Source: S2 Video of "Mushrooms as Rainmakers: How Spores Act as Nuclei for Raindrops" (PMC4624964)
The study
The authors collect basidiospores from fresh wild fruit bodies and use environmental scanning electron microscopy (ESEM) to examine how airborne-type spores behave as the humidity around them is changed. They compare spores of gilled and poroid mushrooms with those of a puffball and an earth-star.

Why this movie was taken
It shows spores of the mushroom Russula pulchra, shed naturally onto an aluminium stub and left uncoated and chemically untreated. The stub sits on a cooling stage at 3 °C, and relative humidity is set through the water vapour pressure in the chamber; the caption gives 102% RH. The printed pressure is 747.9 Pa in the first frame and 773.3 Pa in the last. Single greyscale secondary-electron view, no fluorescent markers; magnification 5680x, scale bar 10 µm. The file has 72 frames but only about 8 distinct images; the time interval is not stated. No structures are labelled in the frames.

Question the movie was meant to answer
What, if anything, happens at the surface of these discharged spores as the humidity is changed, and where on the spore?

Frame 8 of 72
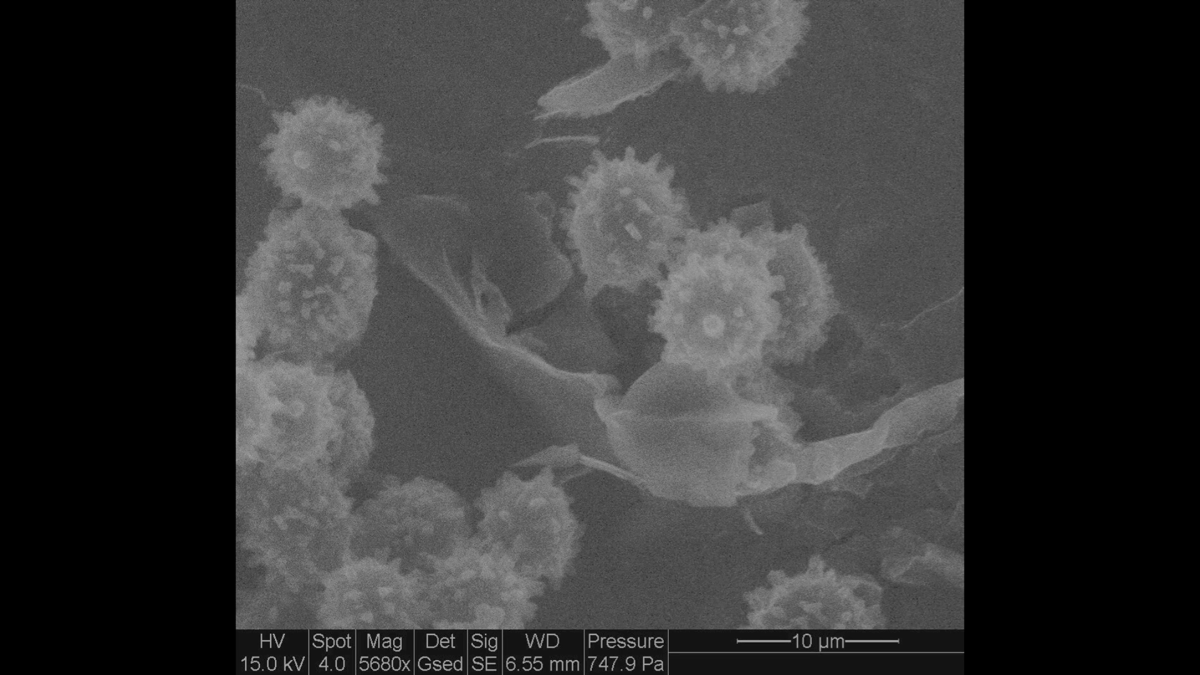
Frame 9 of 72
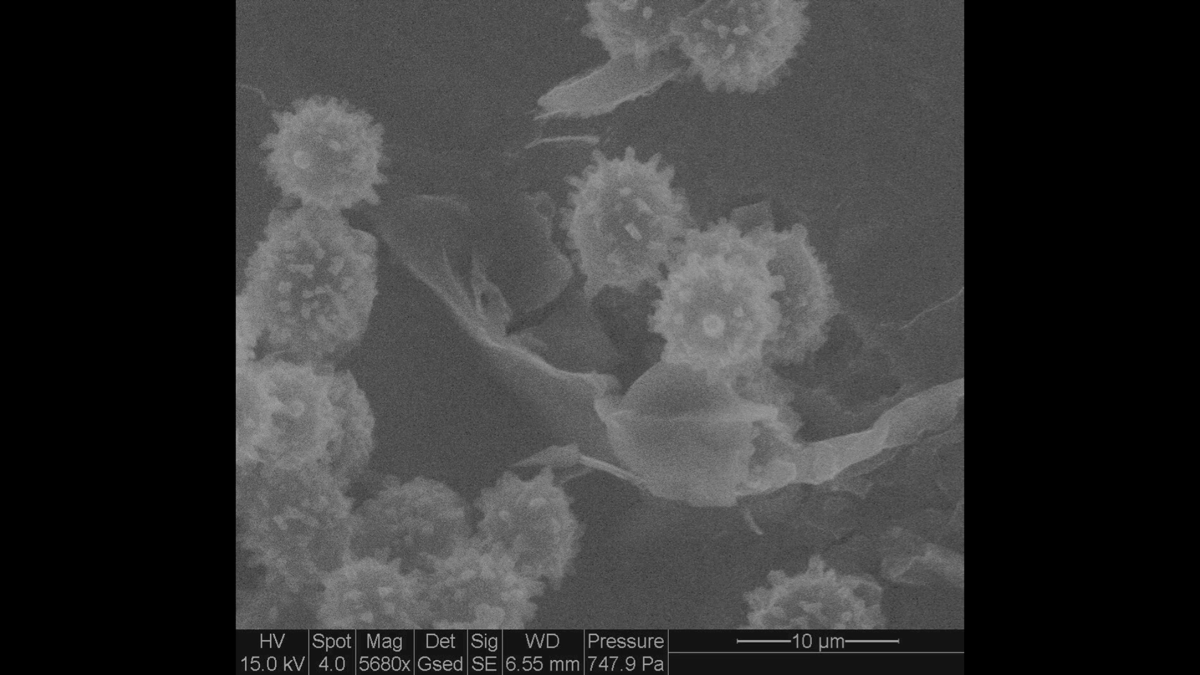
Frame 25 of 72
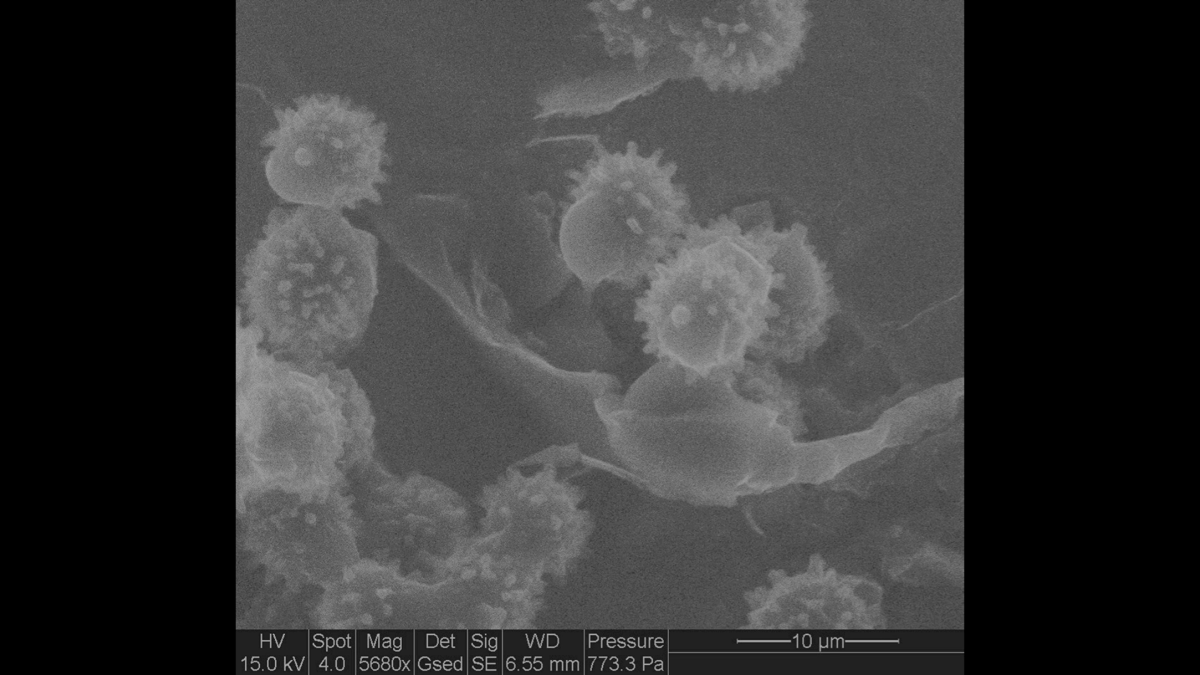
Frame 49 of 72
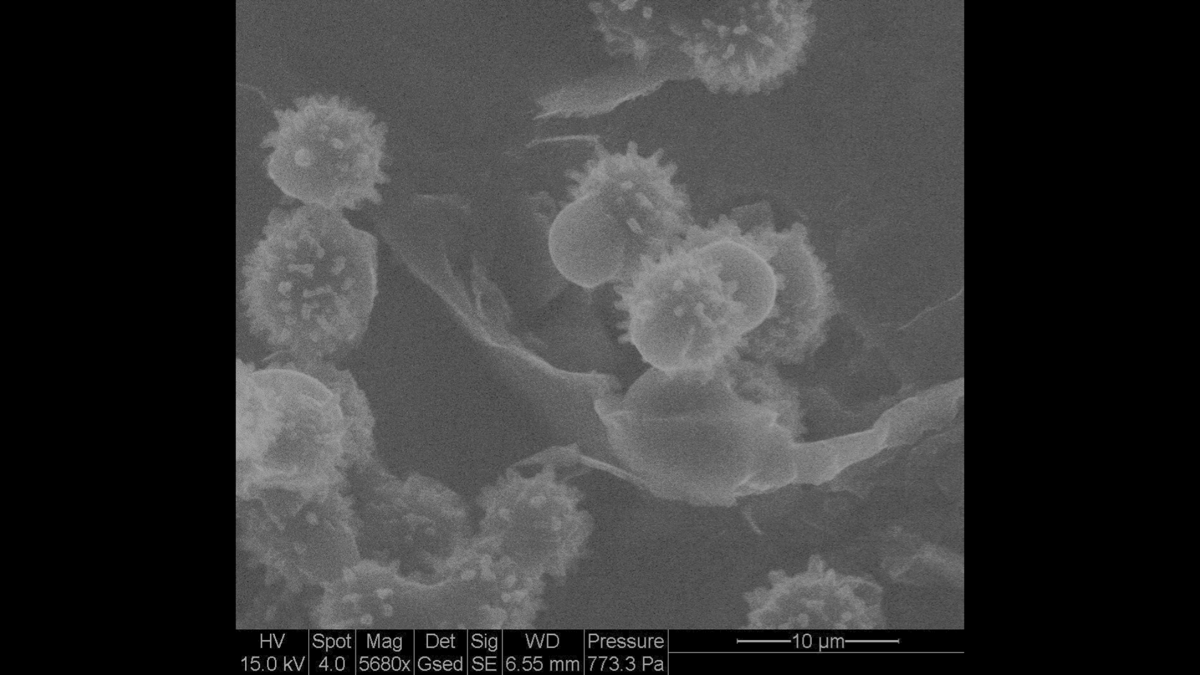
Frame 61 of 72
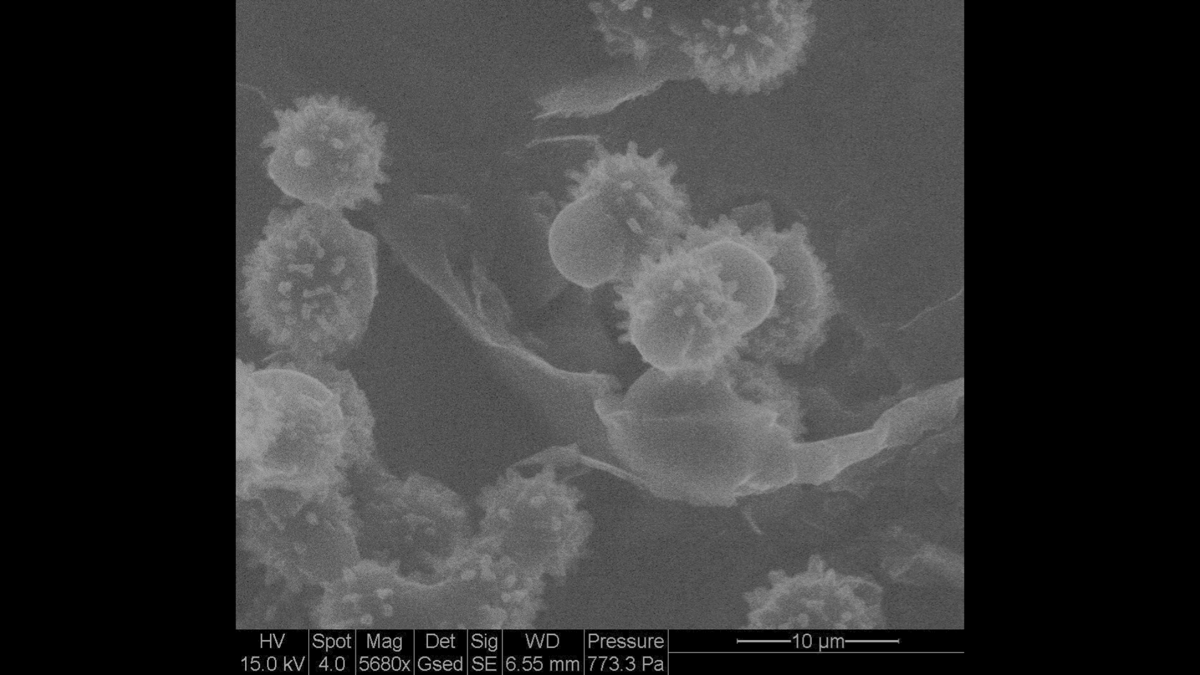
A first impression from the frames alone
Water returns to the face beside the probable hilar appendix, while the appendix itself stays visibly dry. Frames: at 773.3 Pa the smooth bulge or patch borders the single large knob on two spores, and the knob neither swells nor is buried where it can be seen (end spore in frames 25-61, central spore in frame 25). Known: at launch, Buller's drop forms on the appendix and fuses with a separate film on the adjacent face. Inference: fusion may carry the solute from the appendix to the face, so a discharged spore would regrow only the face drop. That would be a physical record of discharge. The alternative is that the face is simply a more wettable, smoother wall (the plage above the appendix).

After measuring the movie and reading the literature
Water regrows beside the spore's attachment knob
On re-wetting, a few shed Russula spores gather water on the face next to the knob that once held the spore to its stalk rather than visibly on the knob, but the source paper already shows this and already suggests that mixing of the two launch drops explains it.

The two tests that would settle the cause, undischarged spores in the same humidity ramp and a chemical map of residue, cannot be run on these data. What follows supports where water is seen, not why.

A mushroom spore is launched when a drop on its attachment knob, the hilar appendix, fuses with a second drop on the adjacent face (PMC2612744; source Fig 1). The first reader saw water return to the face beside a round knob while the knob looked dry, and proposed that fusion had moved the solute.

The movie has three states, changing at frames 25 and 49. On the end spore a smooth bulge appears beside the knob, whose radius is 9.3, 8.9 and 8.9 px. The same measurement registers artificial coats of 1-3 px, so a coat of about 2 px, 0.12 µm, should have been seen; a thinner film could be there. On the central spore the knob is clear only in the first wet state, then cannot be identified after the spore rolls. A profile spore gives the side view the reader asked for: the drop is first seen on the face with the appendix projecting below it, but by the last state it has reached the appendix and leaves only a nub. A fourth spore's knob-like body is lost under water. So the knob stays visibly free throughout in 1 of 4 trackable spores. The one spore of the other movie also starts on the face, and its drop later reaches the knob.

Against a rule, Fig 3 presents a drop on the appendix of a discharged R. aeruginea spore, and in Fig 5 an unlabelled bright spot that may be the appendix is hidden when the drop is present.

The source paper already holds both halves of the finding. It reports regrowth from either site but not both, calls the face more common, and suggests that coalescence at launch mixes mannitol, which spreads on drying. Fig 8 draws two solute sites before launch and one face patch after, and Fig 4D-F comes from this movie. Left as new are only the knob measurement and the count.

The cause stays open. The puffball halo fits a localised solute on launched spores, but puffball walls differ too. I give solute on the face about 60% and transfer from the appendix about 35%; a smoother wettable face would look alike. That face-only wetting records discharge is untested. The result is real but limited, and already reported and explained by the authors.

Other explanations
1. A smoother, more wettable face (plage) without transferred solute, about 20%. For: the wet face in S1 is smooth before wetting; a suprahilar spot is a usual Russula character (openings only). Against: large convex drops at only 101-102% RH fit solute better (inference).
2. Solute secreted on the face before launch, with no transfer. For: Fig 8A puts sugar at two sites before launch. Against: nothing here separates it from transfer; it lies within the 60%.
3. Timing and geometry: water may begin at or near the knob and move to the wider face between the few sampled states, about 15%. For: only three states; the paper notes that appendix drops are seen only when the appendix points away from the stub. Against: in the end and central spores the knob does face the viewer, and in profile the first drop seen is on the face.
4. Image artefact, under 5%: the template-matched movements are small and the drops have convex bright rims.

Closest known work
Nearest: PMC4624964, the source (opened): same movie, same face-versus-appendix distinction, same fusion and mannitol explanation. What is left as new is only the knob measurement on one spore and the count. PMC2612744 (opened at passages): Buller's drop sits on the appendix knob and snaps to the adjacent face at fusion; mannitol and glycerol in washings of discharged spores; no rewetting. PMC5267591 and PMC4141788 (openings only): discharge mechanism and its genetics, no rewetting. PMC9867234 (opening only): Russula suprahilar spot, no water tests.

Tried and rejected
Phase-correlation drift: unreliable, replaced by template matching. End-spore outline by angle: contaminated by threshold and neighbouring spore, discarded. Knob swelling on the end spore: none found, with a synthetic-coat control. Central spore's knob in C: cannot be identified. The large upper-right drop seems to lie on a spore behind and was not counted as a second drop on the central spore (inference). Literature searches found no closer rewetting study.

